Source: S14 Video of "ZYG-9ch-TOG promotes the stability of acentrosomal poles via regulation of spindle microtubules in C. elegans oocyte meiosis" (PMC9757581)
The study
C. elegans oocytes build meiotic spindles without centrosomes. The authors ask how the poles of these spindles are kept stable, using rapid protein depletion and fluorescence recovery after photobleaching (FRAP).

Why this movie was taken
It is the tubulin FRAP experiment on an oocyte spindle, made for comparison with pole proteins. It shows one Metaphase II spindle with no depletion treatment described. Green should be GFP::tubulin (microtubules) and magenta mCherry::histone (chromosomes). The caption's text names GFP::ZYG-9 as the green marker, but its heading and the matching figure panel say tubulin, so the text is probably a copying error. The polar body is on the right side of the spindle. The pole at the bottom is bleached with a 405 nm laser during the movie. Single panel, spinning disk confocal; printed clock from -10 s to 80 s, with images 5-10 s apart according to the methods. Negative time is presumably before the bleach. Scale bar 2.5 µm.

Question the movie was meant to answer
After one pole is bleached, what happens to the green signal there, and over what time, compared with the unbleached pole?

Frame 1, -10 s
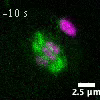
The oocyte has finished its first meiotic division and holds its chromosomes on a second spindle, at metaphase II. With no centrosomes, C. elegans oocytes sort microtubules into a bipolar array, and motors and pole proteins hold the microtubule ends together as two poles. Other work shows these spindles consist of many short, overlapping microtubules, so the structure can persist while its tubulin is continually replaced.

Before bleaching, the spindle is bipolar and intact, roughly 6-7 µm long. GFP::tubulin is concentrated in two broad poles of similar brightness and extends more weakly among the chromosomes, as expected if microtubules are densest near the poles. mCherry::histone marks chromosomes grouped between the poles, with no separated sets that would indicate anaphase. The compact, histone-rich polar body lies beside the spindle rather than beyond a pole, consistent with a spindle still parallel to the cortex. It has little associated tubulin.

Bleaching will erase fluorescence at the lower pole without necessarily removing its microtubules. Recovery would then report unbleached tubulin arriving by subunit turnover from the cytoplasm, by microtubule movement within the spindle, or both. The untouched pole will serve as a control for imaging loss and focus, and may reveal exchange between the poles.

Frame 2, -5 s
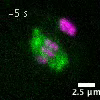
The spindle is still in steady-state metaphase II. GFP::tubulin remains concentrated at both poles, and the mCherry::histone-marked chromosomes stay grouped between them with no sign of anaphase separation. Neither pole shows a bleach-like loss. The lower pole looks slightly more diffuse and is about a tenth dimmer than its partner, but this is within what noise or a small focus change could produce, so both poles still provide a usable pre-bleach baseline.

The whole spindle has shifted by roughly 0.3 µm and turned by about 8°, poles and chromosomes together, while the polar body has hardly moved. That points to the spindle pivoting within the oocyte, probably through cytoplasmic flow or forces at the cortex, rather than to the whole sample drifting. The upper pole now ends in a more tapered tip, which may be microtubules rearranging there or the pole tilting through the focal plane. Because the spindle moves on this timescale, recovery will have to be followed at the pole itself rather than at a fixed position.

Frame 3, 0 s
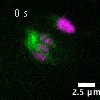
The spindle has just lost the fluorescence of its lower pole to the bleach. GFP::tubulin there has dropped almost to cytoplasmic level, leaving faint traces along the neighbouring chromosomes, while the opposite pole stays bright. A loss confined to one pole within 5 s fits the 405 nm pulse rather than spindle disassembly. The microtubules are probably still there, built largely from darkened tubulin, although this frame alone cannot exclude some laser damage. The chromosomes remain grouped beside the bright pole, with no anaphase separation or collapse. Weaker GFP among them suggests the bleach reached into the midzone.

The spindle has also moved by roughly 0.8-1 µm, more than the polar body, and its chromosomes now appear as three side-by-side groups, so it has probably tilted or rotated too. The upper pole's tapered tip has faded, favouring tilt or focus over lasting rearrangement. This is the low point from which tubulin recovery can be judged.

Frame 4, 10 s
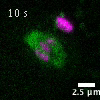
The spindle has already refilled its bleached pole with fluorescent tubulin to about half its former brightness, showing that its microtubules exchange subunits within seconds while the bipolar structure persists. GFP::tubulin again fills a broad pole beyond the chromosomes, at about 60-65% of the opposite pole, and the spindle spans about 7 µm, close to its pre-bleach length. That makes serious laser damage unlikely. The signal reaches the pole's outer end at a nearly even level from the midzone outward, with no bright band trailing behind, which favours assembly of unbleached tubulin throughout the pole. Poleward transport may still contribute: in meiosis I spindles microtubules move toward the poles at about 8.5 µm per minute (PMC8225387), or some 1.4 µm in this 10 s step. The spindle's total GFP has risen by roughly 40%, so reshuffling of fluorescence within it cannot account for the recovery.

The unbleached pole has dimmed by about 15% while histone in the polar body remains bright. Darkened tubulin released from the other pole is probably mixing into it through the shared soluble pool, though tilt, focus or imaging loss may contribute. GFP::tubulin has also returned among the chromosomes, which remain in three groups between the poles, with no anaphase separation.

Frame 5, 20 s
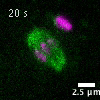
The spindle has now rebuilt most of its bleached pole from fluorescent tubulin. GFP::tubulin there has reached about 85% of the opposite pole and roughly three quarters of its own pre-bleach level, filling it out to a tapered outer end. The gain in this second 10 s is nearly as large as in the first, so half-recovery took around 10 s rather than far less. The pole's microtubules must therefore be exchanging most of their tubulin within about 20 s, leaving room for only a small stable fraction. In meiosis I spindles a narrow bleached stripe near the pole recovers with a half-time of about 4 s (PMC8225387). A whole darkened pole would probably take longer if it depletes the unbleached tubulin nearby.

The unbleached pole has not dimmed further and is about a tenth brighter than at 10 s, though still below its pre-bleach level. Both tilt or focus and dilution of darkened tubulin into the oocyte could give that rebound. Because the two poles brighten together and the spindle's total GFP keeps rising, a simple transfer of polymer between poles is unlikely. The soluble pool in the large oocyte is the more likely source.

The spindle remains a little over 7 µm long, with chromosomes still grouped between its poles, so rapid turnover is compatible with stable metaphase II architecture.

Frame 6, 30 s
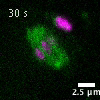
The bleached pole is approaching balance with its partner: its GFP::tubulin is now about 90% of the opposite pole, so the two are again exchanging subunits with what looks like nearly the same fluorescent pool. Both poles nevertheless sit some 20-25% below their pre-bleach brightness. The unbleached pole is dimmer than at 20 s and the bleached pole has not brightened, so the narrowing gap this time comes from a shared dip rather than further gain. A focus change could cause this, and the near-polar-body chromosome group has also become fainter in histone, which favours some tilt. Darkened tubulin still mixed into the nearby soluble pool would lower both poles too. The ratio between poles is therefore a better guide than brightness alone.

The recovered pole is brightest near its outer tip. This could be locally denser microtubules, but tomography of these spindles finds pole-facing microtubule ends scattered along the whole spindle, with no marked preference for the poles (PMC8225387), and one noisy frame cannot establish an enrichment.

The spindle has moved about 0.2 µm with its chromosomes while the polar body stayed put. It remains bipolar, about 7.3 µm long, with no anaphase separation.

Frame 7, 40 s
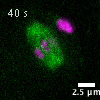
The spindle is still taking fluorescent tubulin into its bleached pole, and the two poles are now equal within a few percent. The bleached pole is about 15% brighter than at 30 s and the unbleached pole slightly brighter, so the shared dip at 30 s was at least partly focus or tilt rather than lasting imaging loss. Both poles remain about 15% below their pre-bleach level, as they would if darkened tubulin were still being diluted out of the nearby pool. The bright spot at the bleached pole's outer tip has gone and tubulin is spread more evenly across that pole, so the tip enrichment noted at 30 s was not a stable feature.

The bleached pole has swung sideways by about 0.6 µm, turning the spindle axis by roughly 9° while its length changes little. The spindle thus pivots as a connected unit, probably through cytoplasmic flow or cortical forces. The polar body has moved too, by about 0.3-0.4 µm in a different direction, so some motion belongs to the surrounding oocyte or sample. Histone in the middle chromosome group looks two-lobed along the spindle axis, which could be paired sister chromatids facing opposite poles or two neighbouring chromosomes, but no sets are moving apart.

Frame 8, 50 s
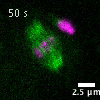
The spindle has brought its bleached pole back to its pre-bleach level of GFP::tubulin: that pole gained about 15% more and is now some 20% brighter than the opposite one, arguing further against a large fraction of stable, still-dark microtubules. The bleached pole looks more compact and brightest toward its outer end, while the unbleached pole is narrower and dimmer. These opposite changes fit a slight tilt better than uniform imaging loss, though microtubules may also be regrouping within each pole, and a last part of the recovery cannot be separated from the tilt. The outer-end enrichment seen at 30 s has partly returned, so it seems to fluctuate.

The poles lie perhaps 0.3 µm farther apart, too little to distinguish elongation from the spindle lying flatter in the focal plane. Chromosomes remain in three groups between the poles, with no anaphase separation. Histone in the middle group is now one bright spot with a fainter patch, leaving the paired-sister reading at 40 s unconfirmed.

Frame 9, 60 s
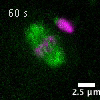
The spindle keeps its two poles evenly supplied with fluorescent tubulin a minute after the bleach, as expected if most microtubules in the bleached pole have turned over. The unbleached pole has regained about 15% of GFP::tubulin brightness and some width since 50 s while the bleached pole has hardly changed, so the poles are equal within a few percent. Its weakness at 50 s was therefore not a steady loss of tubulin to its partner. Tilt or focus probably explains much of it, and a soluble pool regaining unbleached tubulin may also be lifting this pole.

The poles have come back toward each other by roughly 0.3-0.4 µm, leaving the spindle a little over 7 µm long, so the extra length at 50 s was not the start of sustained elongation. C. elegans meiotic spindles are known to shorten and then rotate as chromosomes begin to separate (PMC10775986), but a change this small fits tilting equally well.

Histone now forms a fainter, more continuous band across the spindle, and the bright middle spot has faded. The chromosomes are probably being viewed at a different depth; no sets are separating.

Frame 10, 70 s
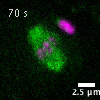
The spindle now has both poles back within about 5% of their pre-bleach GFP::tubulin, so the recovery is holding at 70 s with no late loss. The bleached pole shows little further gain, while the unbleached pole has brightened again and nearly made up the dimming it showed from 10 to 50 s. Chromosomal histone has not brightened in the same way, so refocusing alone explains this poorly. It fits a soluble pool in which the darkened tubulin has been diluted through the oocyte. Signal is also a little stronger along the chromosomes, linking the poles more continuously on the side facing the polar body, which probably reflects a better-centred view of the midzone rather than new assembly. The bleached pole looks brighter at its outer end, but an unnaturally straight edge bounds this region, so it is poor evidence for tip enrichment.

The chromosomes again resolve into three groups, and histone in the middle one is two-lobed along the spindle axis, as at 40 s. Its return slightly strengthens the paired-sister reading, but no sets are separating. The spindle spans perhaps 0.3 µm more, within earlier fluctuations, and its axis has turned about 7°. This time the polar body has shifted about 0.25 µm in a similar direction, so part of the spindle's displacement is probably movement of the whole oocyte or sample.

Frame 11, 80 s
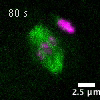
The spindle ends the recording still bipolar, with fluorescent tubulin filling both poles 80 s after the bleach. GFP::tubulin is similar in the two poles, and both remain near their pre-bleach levels. In the bleached pole it is stronger on the side facing the polar body and toward the outer end. The straight edge seen at 70 s has gone, but another one now cuts that pole's polar-body side, so fine distribution within the pole cannot be trusted in these last two frames. Signal beside the chromosomes on the polar-body side has weakened, so the stronger link at 70 s was probably a matter of viewing depth.

The axis has turned a few degrees at nearly unchanged length. Histone remains in three groups, the middle one still two-lobed but with unequal lobes; this suits paired sister chromatids without proving it, and no sets separate.

Overall, the bleached pole regained about half its tubulin signal by 10 s, reached about 85% of its partner by 20 s and roughly 90% by 30 s, and returned to its own pre-bleach level by about 50 s. Its microtubules therefore turn over fast, probably from the soluble pool, while the pole itself persists.

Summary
The C. elegans oocyte maintains a metaphase II spindle without centrosomes, and this spindle keeps its shape while continually replacing its tubulin. Before the bleach (-10 and -5 s), GFP::tubulin filled two broad poles, with mCherry::histone-marked chromosomes between them and the polar body alongside. At 0 s the bleached pole had fallen to roughly an eighth of its former signal while its partner stayed bright. By 10 s it had regained about half its pre-bleach level. It reached about 85% of its partner at 20 s and 90% at 30 s, and roughly matched or exceeded it from 40 s to 80 s.

Recovery within seconds means that microtubules in the pole exchange subunits quickly, probably with the large soluble pool. The spindle's total GFP roughly doubled between 0 s and 60-80 s, so the signal was not merely moved from one pole to the other. Other work describes these spindles as arrays of short, overlapping microtubules that turn over within about 10 s and also move poleward (PMC8225387), which would let the structure outlast its parts. The spindle shifted and pivoted. It was about 7 µm long before the bleach and up to 0.5 µm longer at the end, a change that tilt could explain. Its chromosomes remained between the poles, with no anaphase separation.

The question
The movie answers this clearly in outline, but only roughly in numbers. GFP::tubulin in the bleached pole is nearly lost at 0 s, about half restored at 10 s, at 85-90% of the unbleached pole by 20-30 s, and back at its own pre-bleach level by about 50 s. Half-recovery took about 8-13 s, shorter when scaled to the unbleached pole and longer in absolute brightness. That is slower than the 4-5 s reported for narrow stripes in meiosis I (PMC8225387), perhaps because darkening a whole pole depletes unbleached tubulin nearby. The unbleached pole was about 10-25% below its starting level from 10 to 50 s, then returned to within 5% by 70-80 s. Mixing and later dilution of darkened tubulin fits this. Tilt and focus probably add the short fluctuations. The key frames are -5, 0, 10, 20, 30 and 50-80 s. In companion movies of single spindles, ZYG-9 recovers a little more slowly than tubulin, reaching about 85% of its pre-bleach pole ratio at 30 s, while ASPM-1 has regained only about a quarter by 25 s. One moving spindle per protein, sampled this coarsely, cannot give a precise half-time or stable fraction.

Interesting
1. A faint patch of GFP::tubulin sits at one end of the polar body throughout, before and after the bleach, with almost none at the other end. It could be leftover meiosis I microtubules or a midbody remnant, or merely cytoplasm. Its persistence is clear; its identity is not. Test: z-stacks with midbody and membrane markers, then bleach the patch; a stable remnant should recover slowly.

2. The spindle pivots as a unit: its axis swings by about 15° between -10 and 10 s and is back near its starting angle by 40-50 s. Poles and chromosomes therefore stay mechanically linked during rapid tubulin turnover. Movement is clear, but its cause is not; flow, cortical force or sample motion could contribute. Test: track both poles in 3D alongside yolk granules, with and without dynein or kinesin-1 depletion.

3. The middle chromosome group looks two-lobed along the axis, most clearly at 40, 70 and 80 s and with unequal lobes, possibly sister chromatids facing opposite poles. Confidence is low, because six sister pairs are expected but only three groups resolve, so the lobes could be neighbouring chromosomes. Test: higher-resolution imaging with kinetochore and AIR-2 markers.

